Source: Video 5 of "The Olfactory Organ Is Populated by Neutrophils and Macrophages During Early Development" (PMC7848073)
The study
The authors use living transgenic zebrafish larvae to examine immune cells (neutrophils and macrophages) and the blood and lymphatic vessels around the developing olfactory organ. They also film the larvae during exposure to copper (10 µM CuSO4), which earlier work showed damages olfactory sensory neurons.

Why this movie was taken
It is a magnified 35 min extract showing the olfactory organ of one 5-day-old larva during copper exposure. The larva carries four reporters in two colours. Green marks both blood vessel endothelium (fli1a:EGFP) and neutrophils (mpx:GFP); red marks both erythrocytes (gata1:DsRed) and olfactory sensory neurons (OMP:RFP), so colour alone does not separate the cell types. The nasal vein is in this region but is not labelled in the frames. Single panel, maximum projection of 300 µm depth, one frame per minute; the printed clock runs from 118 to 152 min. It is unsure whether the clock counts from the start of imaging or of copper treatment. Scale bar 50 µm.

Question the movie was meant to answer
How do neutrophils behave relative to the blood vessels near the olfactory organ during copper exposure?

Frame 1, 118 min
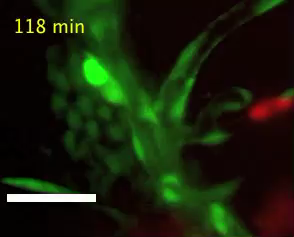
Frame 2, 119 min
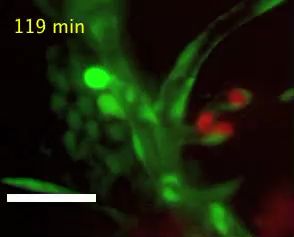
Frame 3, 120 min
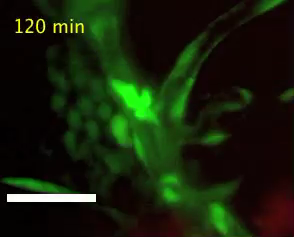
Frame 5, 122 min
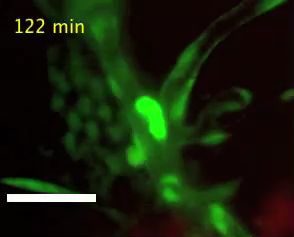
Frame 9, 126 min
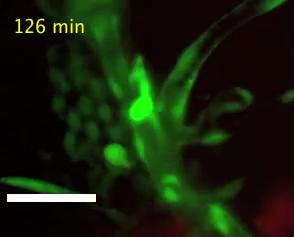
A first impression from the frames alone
Blood cells vanish from the side vessels while the bright neutrophil sits at the junction and return when it leaves. Seen: DsRed signal is in the loop region at 118 and 119 min. It disappears at 120 min, when the bright neutrophil reaches the junction. It stays absent through 143 min except for one faint patch at 138 min (1 of 24 frames). It returns at 144 min, when the cell's rear bulb leaves its site, and is present in all 9 frames from 144 to 152 min. The notes treat the neutrophil hold and the intermittent perfusion as unrelated. Inference: the cell may partly plug or narrow the junction, which would favour an intraluminal position, or compress it from outside. The reverse is also possible: low flow may let the cell stay and turn round. It is one on-off-on episode, so chance remains plausible.

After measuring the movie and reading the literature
Parked neutrophil probably does not block blood cells
In one copper-treated zebrafish larva, red blood cells were almost absent near a small vessel loop for 24 minutes while a neutrophil sat by the vessel junction, but they reappeared while it was still there, and in the companion movie two of two neutrophil visits to similar junctions showed no detectable loss of blood cells, so a blockage is unlikely though not excluded.

The idea is that a neutrophil parked where a small vessel loop joins a larger vessel keeps red blood cells out, and that they return when it leaves. The tests that would settle this (fast flow imaging, optical sections, removing the neutrophil, the full recording) cannot be run here, so cause is untested.

What is seen, in one larva and one episode: red signal in 2 of 2 frames at 118-119 min, 1 of 24 at 120-143 min and 9 of 9 at 144-152 min. The static red background is steady and no frames repeat, so this is not an imaging fault.

The stated timing is wrong. The bright neutrophil is 13-23 pixels from my junction point at 126-143 min, but back on it at 144-148 min, when red is present in 5 of 5 frames. It leaves only at 149 min. At all four junction points tried it has not left by 148 min. A faint red object steps down the loop, lies beside the neutrophil at 148 min and is in the upper branch at 149 min. In a projection this could be at another depth. The bright signal at 149-152 min hardly moves, probably one stalled erythrocyte. Against my reading, 122-125 min also has the cell on the junction and no red, and circular shifts give 1 of 35 for the hold to 143 min, though 6 of 35 for the whole stay.

Video 4, apparently another larva, has similar junctions and many red cells. In 0 of 2 neutrophil visits was there a significant excess of empty frames. On the left the loop was empty in 0 of 21 visit frames against 1 of 198 others. On the right it was 2 of 15 against 24 of 204, while the right upper segment was somewhat emptier, 5 of 15 against 40 of 204, shift fraction 0.26. The measure detects obvious cells and gaps, but these vessels are better perfused and two visits are few, so a small effect would be missed.

In the passages and figures read (3, 8, 9, 10), the source paper describes neutrophils touching vessels and the direction of flow, not flow changes. Neutrophil stalling of capillaries is established in mice (PMC7303150), and low, variable flow in zebrafish vessel loops is also known (PMC3419171).

The likeliest reading, about 75%, is sparse red cell passage, sampled once a minute, that coincided once with a neutrophil stay. A plug or squeeze has about 10%. Nothing new is established.

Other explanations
(1) Luminal plug or external compression: about 10%. For: red disappears at 120 min as the cell comes within 15 px, and it is absent at 122-125 min when the cell is at 0-1 px. Against: red at 144-148 min with the cell there again, the 138 min patch, and 0 of 2 Video 4 visits with significant loss. Inside or outside the vessel cannot be read from a maximum projection.
(2) Low flow lets the neutrophil stay or turn: about 10%. For: fits the sparse perfusion. Against: 2 of 2 Video 4 visits occurred beside vessels carrying red cells. One episode cannot test direction of cause.
(3) Imaging artefact (focus, drift, repeated frames, red-channel loss): under 5%. Against: static red background and unique frames. Minute sampling can miss fast cells; this is part of the leading explanation.

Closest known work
Nearest: PMC7303150 (opened, passages): adherent neutrophils transiently stall cortical capillaries in APP/PS1 mice and anti-Ly6G lowers the stalls. Same: the proposed mechanism. Differs: mouse capillaries, causal test, about 96,000 segments scored.
PMC3419171 (opened, passages): zebrafish midbrain segments due for pruning have low, variable, bidirectional flow, mostly within loops. Same: irregular flow in larval vessel loops. Differs: other vessels, fast line scans, no neutrophil link in the passages read.
PMC3795766 (opened, passages): blood flow is rerouted between zebrafish head vessels (CrDI and NCA) before pruning. Differs: 34-48 hpf, no neutrophil link in the passages found.
PMC13334891 (opened, passages): review of capillary stalling by leukocytes or red cells.
PMC8395146 (abstract opening only): leukocyte plugging after subarachnoid haemorrhage in mice.
Left as new: nothing established; only one unreplicated coincidence at this vessel.

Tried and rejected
Template matching of Video 5 into Video 4: best scores about 0.74 at an implausible 0.4 scale, both orientations similar; uninformative. Frame-to-frame red correlation as a stall detector in Video 4: left visit mostly in the ordinary range, but one loop pair (0.74) exceeds the other frames' 97th percentile (0.71) and single upper and lower pairs reach 0.70 and 0.73, so brief stalls are not excluded. Higher red during the left visit as upstream crowding: not claimed because red rises late in the movie generally. The first strict left visit count (7 frames) was replaced by the 21-frame visit, with neutrophil pixels masked. The first right loop ROI (empty 40% against 50%) was enlarged in a check (13% against 12%). At threshold 80 the result is unchanged: smallest shift fraction 0.52. The first tracking script failed and was rerun.

